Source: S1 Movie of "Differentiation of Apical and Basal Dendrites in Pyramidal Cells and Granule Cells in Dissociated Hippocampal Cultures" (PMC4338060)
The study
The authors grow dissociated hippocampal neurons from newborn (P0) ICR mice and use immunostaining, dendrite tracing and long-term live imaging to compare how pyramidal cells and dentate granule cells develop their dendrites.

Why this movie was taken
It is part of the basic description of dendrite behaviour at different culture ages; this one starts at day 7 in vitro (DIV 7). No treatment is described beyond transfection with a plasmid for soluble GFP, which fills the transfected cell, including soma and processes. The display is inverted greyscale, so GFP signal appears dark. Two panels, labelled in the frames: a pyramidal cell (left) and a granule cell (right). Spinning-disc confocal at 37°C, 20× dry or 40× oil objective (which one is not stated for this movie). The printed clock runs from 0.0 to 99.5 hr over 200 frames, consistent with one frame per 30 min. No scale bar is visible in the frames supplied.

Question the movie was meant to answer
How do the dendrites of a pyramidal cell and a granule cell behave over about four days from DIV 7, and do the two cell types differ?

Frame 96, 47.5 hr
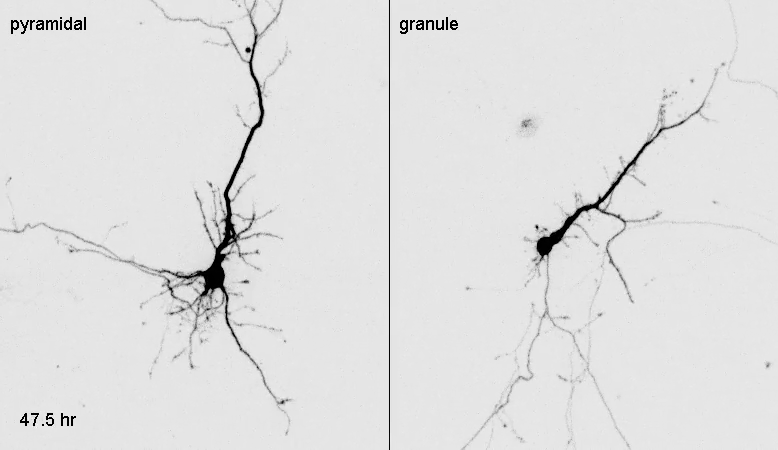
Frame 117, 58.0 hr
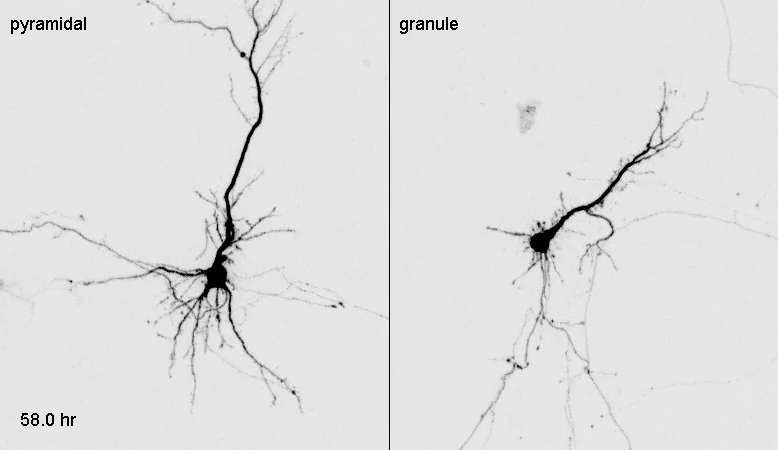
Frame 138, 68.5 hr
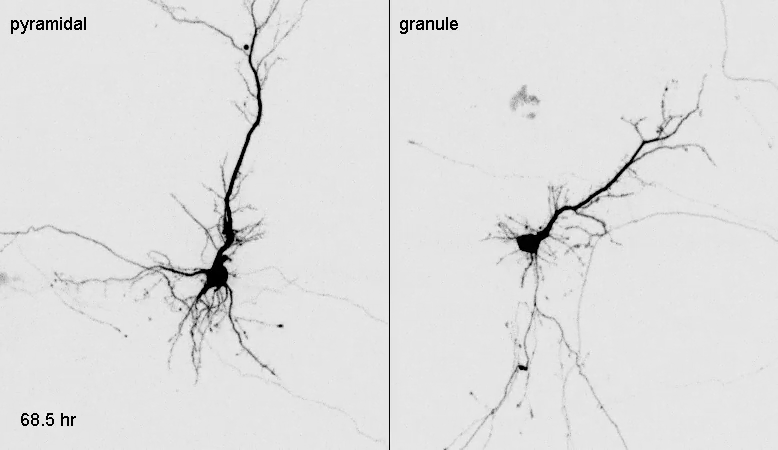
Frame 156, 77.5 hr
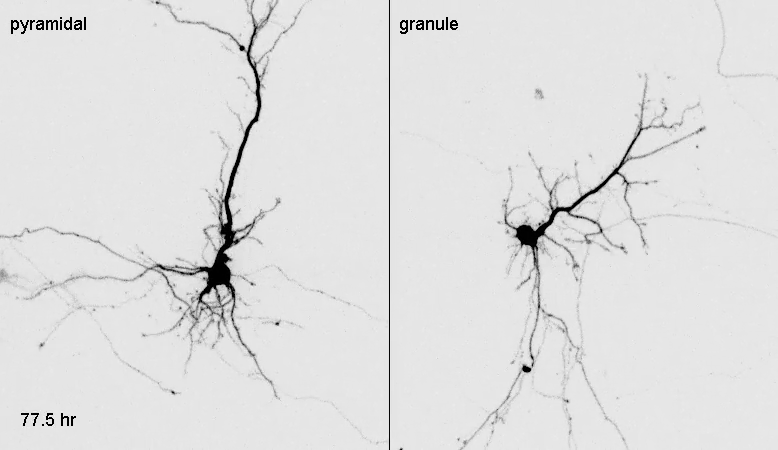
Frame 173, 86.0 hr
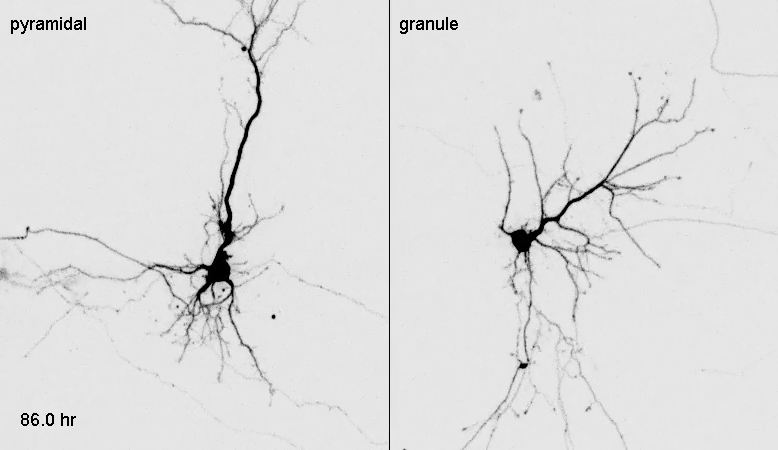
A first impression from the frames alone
The primary trunk shortens from its base, so the oldest fork moves back toward the soma. The notes stress the main split moving outward. Late in the movie the reverse happens proximally. By eye on the close-ups, the stretch from soma to lower-branch origin is longest at about 22-50 hr and has lost roughly a third or more by 86-99.5 hr, while the arbor's overall reach is roughly kept. Around 42-51 hr a bulge sits at the dendrite base beside the soma; from about 54 hr the soma looks larger and more polygonal, and the trunk base later looks thinner and more crooked. Inference: the soma may absorb the dendrite base, the nucleus or organelles may shift, or tension from branches and axon may slide the shaft. This could turn former dendrite-base twigs into soma-borne dendrites and help explain the late multipolar form. Measurements are rough and the cell also drifts.

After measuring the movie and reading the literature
Dendrite trunk shortens, drawing its fork toward the soma
In one cultured granule neuron, the thick stem between the cell body and the first fork of its main dendrite lost about half its length over two days while the measured segments just beyond the fork kept theirs, so the fork ended up close to the cell body.

This is one granule cell, with no marker for nucleus, Golgi or microtubules and no cell-free landmark, so the mechanism is untested. What can be seen is clear. The cell begins with a thick stem that forks into an upper and a lower branch. The first reader thought the stem later shortens and the fork returns toward the soma. It does, by more than was estimated. Soma edge to fork averaged about 64 px at 20-25 h and again at 37-45 h, then fell to 29 px, a loss of 54%; measured from the soma centre it fell from 72 to 38 px. Against the first frame the loss is only about 27%, because the stem grew early, and it swung by several px before 45 h. The fork is the same throughout: its lower branch has an elbow at a crossing fibre and can be followed.

The loss has two steps. Between about 45 and 56 h a bulge at the dendrite base merges with the soma, whose radius rises from about 7 to 9 px. This fits the reader's idea of absorption. After a plateau, between about 72 and 95 h, the stem falls from 49 to about 30 px with no further soma growth. Internal rulers place most of this loss between a twig near the soma and the kink (25.8 to 14.8 px), while fork-to-elbow stays near 38-36 px and fork-to-next-fork, visible from frame 165, near 56 px.

Which end moves? Against an axon blob and a fibre corner, the fork travelled toward the soma in frames 148-176 while the soma did not advance; it drifted a little the same way. Both references are neurites, so this is moderate evidence. Local shaft shortening is my preferred reading; tension or contraction is inference.

In the same form the event appears in none of the three other movies. The S1 pyramidal stem changes little (216 to 213 px from frame 96), as do both DIV 13 cells. The DIV 4 granule cell shows a relative: axon root and lower-dendrite fork approach the soma within about 8 h, which looks more like soma movement or reshaping.

The source paper reports dendrite turnover, replacement and Golgi relocation, not this. The closest paper I opened, PMC5335612, describes a newborn granule cell soma moving along its primary dendrite to the first branch point in slices. The outcome is similar; the apparent mover differs. I call it a new case of a known kind.

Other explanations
1. Soma translocation along the stem to the fork (about 0.25). For: described in young granule cells in slices (PMC5335612); gives the same relative geometry; something like it may occur in S3. Against: in step 2 the soma does not advance toward the fork but drifts the same way by less. The references are imperfect, and step 1 has no reliable reference (blob faint, corner match 0.54-0.82).

2. Soma absorption of the dendrite base throughout, the first reader's lead idea (about 0.1 as sole cause). For: step 1. Against in step 2: soma size is flat, and by eye the base twig stays just outside the soma edge.

3. Projection or tilt artefact (about 0.06). For: 2-D display, crooked late stem. Against: steady distal segments, a late shape held for more than 10 h. Not excluded without z data.

4. Fork re-formed or a different fork (about 0.03). Against: the elbowed branch is followed, and fork-to-elbow length is near constant.

5. Mask or saturation growth (about 0.01 as sole cause). Against: the centre-to-fork measure also falls.

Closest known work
PMC5335612 (opened, keyword passages): time-lapse of newborn granule cells in entorhino-hippocampal slices; between 8 and 9 dpi 'gradual translocation of the soma along the primary dendrite to the first branching point', giving two primary processes (Fig 7a). Same: granule cell, distance from soma to first fork collapses. Differs and left as new: dissociated culture; a measured time course; loss located mostly in the proximal shaft; the fork, not the soma, appears to move; a stem of about 29 px remains.

PMC11536041 (abstract seen only): axon-carrying-dendrite neurons in hippocampal culture, where one precursor neurite gives rise to the axon and then the dendrite; relevant only to the S3 axon-root shift.

PMC4338060 (source, opened): dendrite turnover only. Seven searches showed no measured stem shortening by fork movement in titles and abstract openings; full texts were not searched.

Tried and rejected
Sequential template matching of the upper-right fibre corner was poor (minimum score 0.44) and was replaced by independent matching plus the axon blob. The blob is faint before about frame 128 and after about 184, so only frames 148-176 are used for motion; step 1 motion is untested. Constant stem length with only soma growth was rejected by centre-to-fork. Absorption as the whole story was rejected by flat soma radius in step 2. Whole-movie scaling was rejected by the S1 pyramidal cell, and a general effect on all cells by it and the two S2 cells. The first reader's 'overall reach roughly kept' was not measured; only fork-to-elbow (from frame 147) and fork-to-next-fork (from frame 165) were. Whether a late multipolar form results from twigs becoming soma-borne was not tested; the base twig stayed just outside the soma by eye.

